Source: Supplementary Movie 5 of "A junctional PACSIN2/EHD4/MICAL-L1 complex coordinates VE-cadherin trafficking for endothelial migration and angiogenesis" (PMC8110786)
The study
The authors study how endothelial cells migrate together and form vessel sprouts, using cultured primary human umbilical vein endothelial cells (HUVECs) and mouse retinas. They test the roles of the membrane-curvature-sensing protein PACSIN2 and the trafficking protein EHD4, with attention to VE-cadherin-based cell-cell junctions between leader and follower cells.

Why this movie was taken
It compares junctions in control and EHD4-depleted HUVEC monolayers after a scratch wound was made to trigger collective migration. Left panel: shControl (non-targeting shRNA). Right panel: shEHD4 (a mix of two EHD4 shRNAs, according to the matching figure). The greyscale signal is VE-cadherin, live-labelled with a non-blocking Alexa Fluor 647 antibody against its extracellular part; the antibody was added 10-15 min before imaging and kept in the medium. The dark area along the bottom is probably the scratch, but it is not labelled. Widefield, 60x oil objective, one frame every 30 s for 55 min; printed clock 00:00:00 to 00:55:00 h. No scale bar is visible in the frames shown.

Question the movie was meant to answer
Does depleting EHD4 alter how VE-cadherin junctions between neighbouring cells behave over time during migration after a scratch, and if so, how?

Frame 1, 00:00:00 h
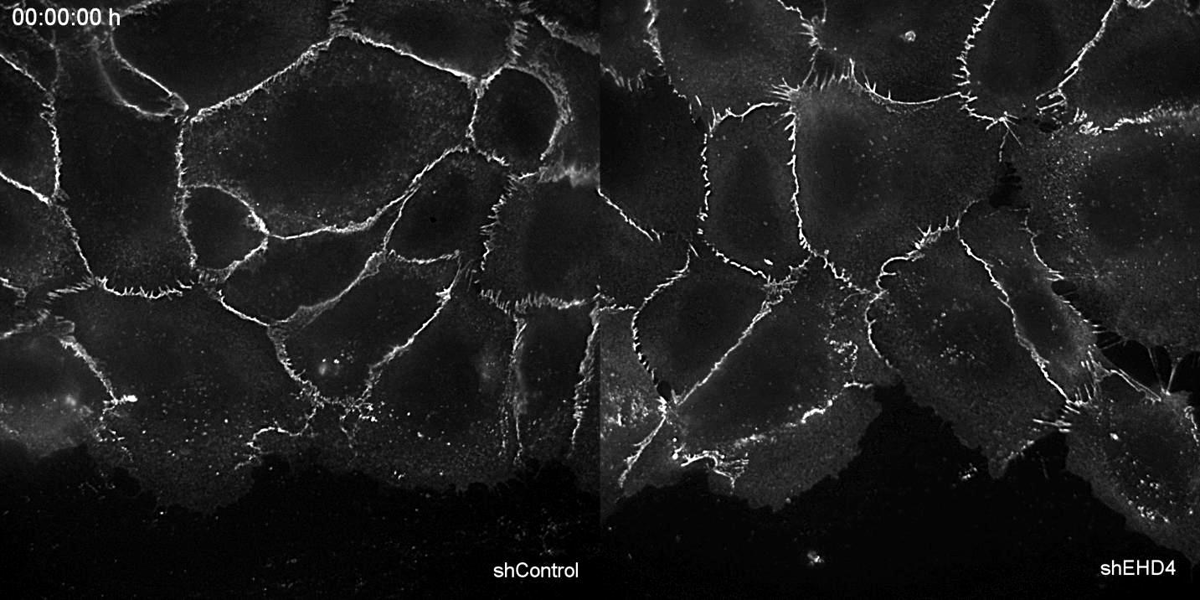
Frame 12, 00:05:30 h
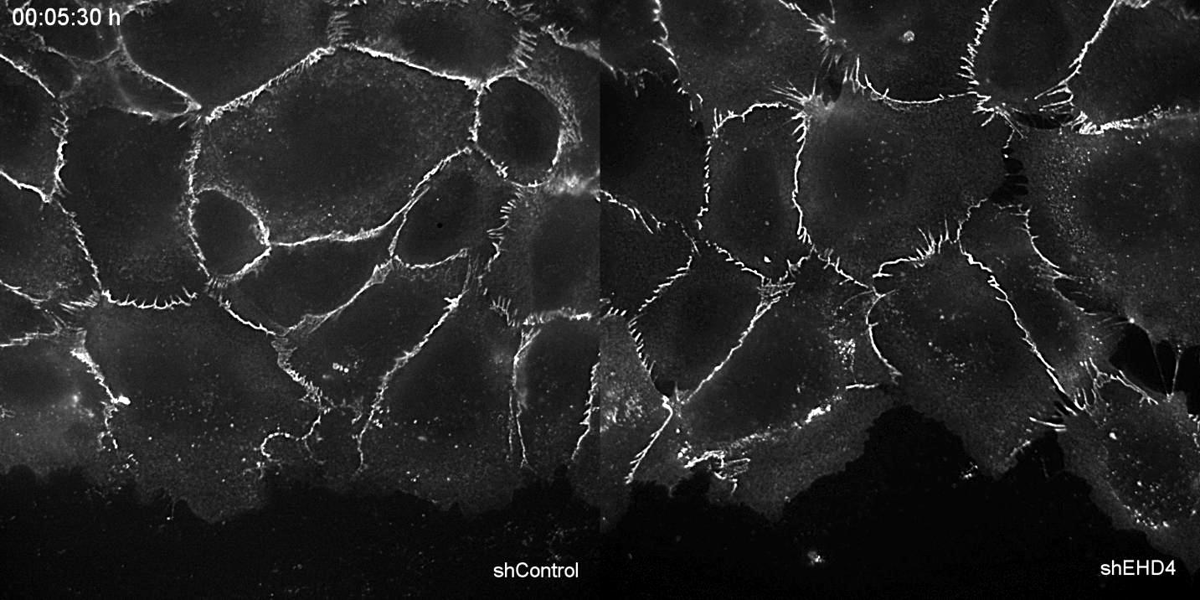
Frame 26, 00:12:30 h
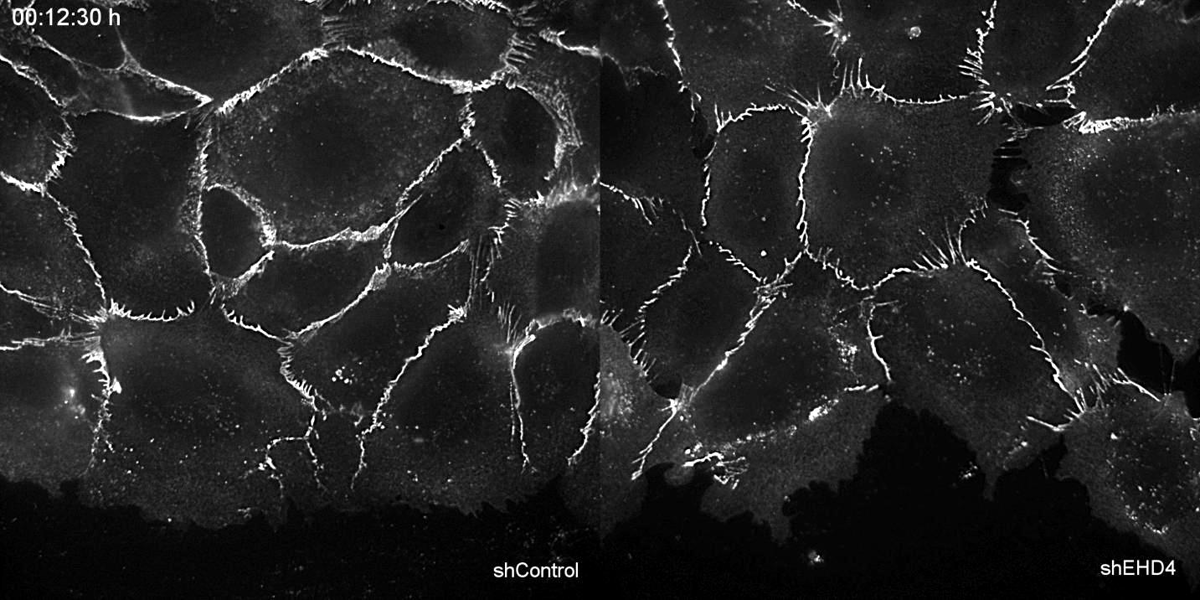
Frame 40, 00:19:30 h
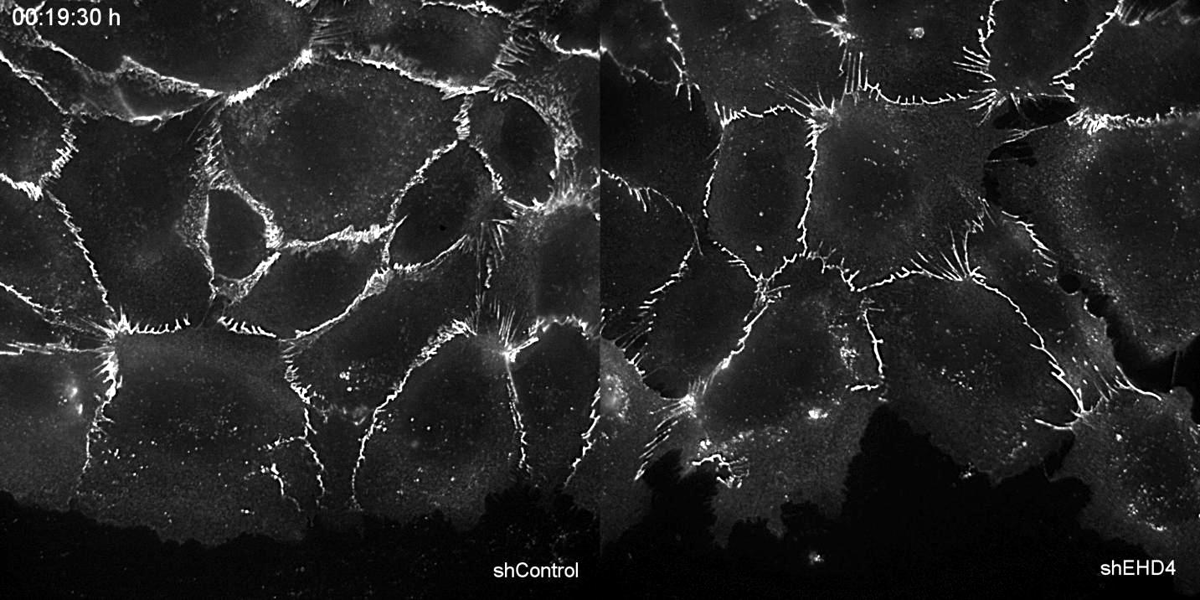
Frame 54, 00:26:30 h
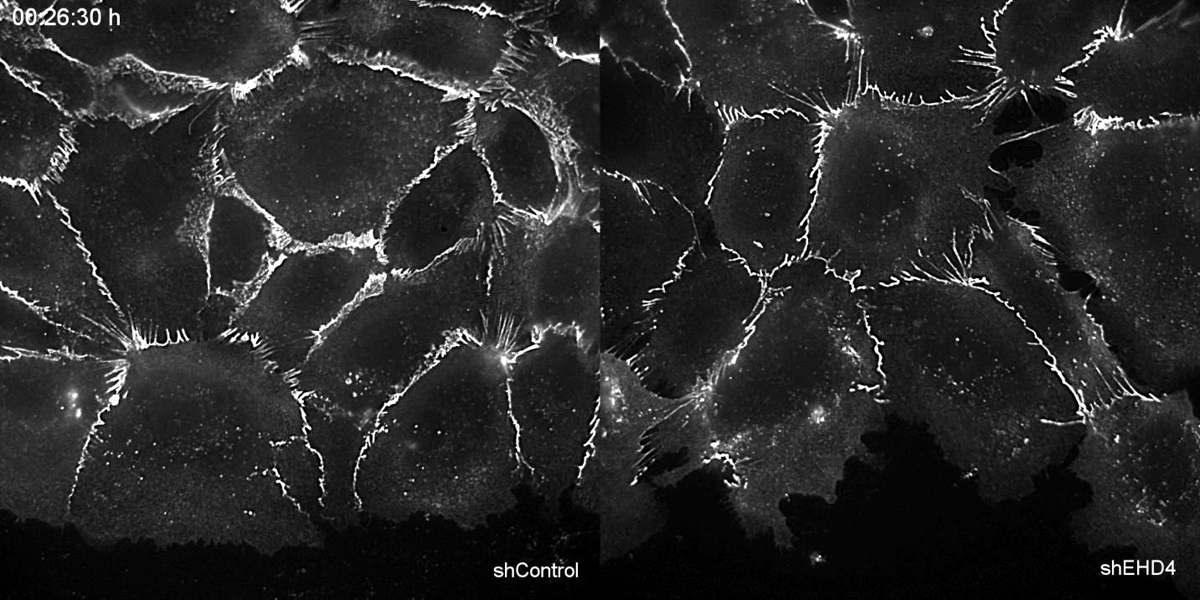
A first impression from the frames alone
The teeth of one control junction swing by roughly a right angle while contact persists. Seen: at frames 1-16 this border is a comb with teeth running mostly sideways. Through frames 23-38 the teeth become a radiating fan, and by frames 79-104 long teeth run nearly along the front-to-rear direction. The lower part of the old comb thins into a beaded strand. No dark hole opens. Inference: the pulling axis rotates toward the scratch and VE-cadherin is redistributed along it. Direction, which gap size and tooth length ignore, may be where control and depleted junctions differ: control teeth may reorient, depleted teeth may only lengthen.

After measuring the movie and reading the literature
Junction teeth change direction, probably by replacement
At one border between control endothelial cells, the adhesion teeth change from mostly sideways to mostly front-to-rear in about 12 minutes; this looks more like old teeth disappearing and new ones growing than one comb turning, but the fate of each tooth could not be followed reliably.

What could not be shown comes first. The fate of individual teeth was not followed reliably: of three sideways teeth seeded at frame 1, one was followed and two traces failed. The measuring box was fixed, tooth angle relative to the border was not computed, and there is no actin or traction signal.

What is seen, at one border of one control field, is a change in direction. Beside the dark oval cell, the main axis of VE-cadherin teeth turns by about 80 degrees, mostly between 4 and 13 minutes; the sideways share of ridge length falls from 0.69 to below 0.1 and the front-to-rear share rises from 0.06 to above 0.7. By frames 105-108 it is partly mixed again (0.27 and 0.49). No hole is seen, and drift by translation cannot turn an axis.

It is probably not one comb swinging. By eye, the upper sideways teeth crowd together and merge into the border above as the cell corner slides down, while upright teeth appear from the steep border below. Three of four later teeth trace back to that border line. The fourth traces back to a sideways prong that turns by at least about 40 degrees and perhaps 74, so pivoting does occur. The three traces may have been drawn to a bright ridge, and forward and backward traces of the prong disagree in the middle. None of 14 automatic tracks at the site turns more than 22 degrees, but all begin after the main change. I put replacement as the main route at about 65%.

The proposed contrast, with control teeth turning and depleted teeth only lengthening, is not established. Tracks turning more than 22 degrees number 9 in control and 18 in the depleted panel, and the largest turns are 51 and 52 degrees. Overlapping window counts (17% of 18 against 4% of 27) and the few longest tracks (1 of 6 against 0 of 6) lean the other way. With one field per condition, neither direction holds. Neither panel becomes more aligned front-to-rear overall, and Movie 4 shows no large turn in either condition.

Direction was not ignored in the paper. Supplementary Fig. 4 plots junction angle to the scratch in fixed cells, as did the 2016 pacsin2 paper. For Movie 5, Fig. 6 plots only length and lifetime. What remains is one time course of one border; Hayer 2016 could not be opened and may already contain the like.

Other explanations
(a) Mainly coherent pivoting of the same teeth (about 20%): for, 1 prong turns about 40-74 deg; against, 3 of 4 later teeth trace elsewhere and the upper comb merges away by eye. Not excluded.
(b) The border turns with its cells or moves through the fixed box (about 15% as main cause; possible contributor otherwise): for, corner and tooth roots move, panel drift 10-25 px; against, the border stays steep by eye and the changing teeth are seen directly. Border angle and moving-box tests not run.
(c) Imaging artefact alone: under 3%.
(d) Control-specific turning, lost after EHD4 depletion (about 5%): tracks of at least 12 frames turning over 22 deg number 9 in control and 18 in shEHD4 (total tracks of that length not counted); of tracks of at least 20 frames, 4.5% of 44 versus 7.0% of 57 exceed 30 deg, maxima 51 and 52. Pointing the other way: at least 40 frames, 1 of 6 control versus 0 of 6 shEHD4 exceed 30 deg; windows turning over 60 deg by f57-60, 17% of 18 control versus 4% of 27 shEHD4, and by f89-92, 28% versus 7%. Windows overlap and 2 of the 3 control windows passing both times are this site. One field per condition: no difference established either way.

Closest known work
Nearest opened: PMC4947187 (Dorland 2016, passages). Same: focal adherens junction orientation measured relative to the scratch (Fig. 3a; pacsin2 on the side opposite migration in 76.5%), movement of these junctions tied to asymmetric actomyosin. Differs: fixed-cell angles; no time course of one border switching direction in the passages read.
PMC8110786 (source, opened): static angle in Supp. Fig. 4; length and lifetime in Movie 5.
PMC13404086 (JCB 2026, passages opened): asymmetric junctions may be static or remodel; lifetimes measured; no tooth turning in passages read.
PMC2845098 (abstract only): discontinuous junctions at stress-fibre ends, highly dynamic. PMC5738342 (abstract only): polarised junction remodelling.
Hayer 2016 (PMC6159904): could not be opened, so it may already show fingers changing direction.
Left as new: one time course of one border's teeth changing axis.

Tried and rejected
Automatic segment linking: positive control (frame rotated 1 deg/frame) read 0.99 deg/frame, so it detects rotation, but it never held a comb tooth from f1. Seeded traces comb_up_fwd and T2 failed. Panel-wide rotation toward the scratch rejected: share within 30 deg of vertical falls 0.385 to 0.336 in control and 0.401 to 0.347 in shEHD4. Checks gave no usable measurement. Not run, no calls left: moving box, border-versus-tooth angle, full hand count of teeth. Last literature search added nothing closer.

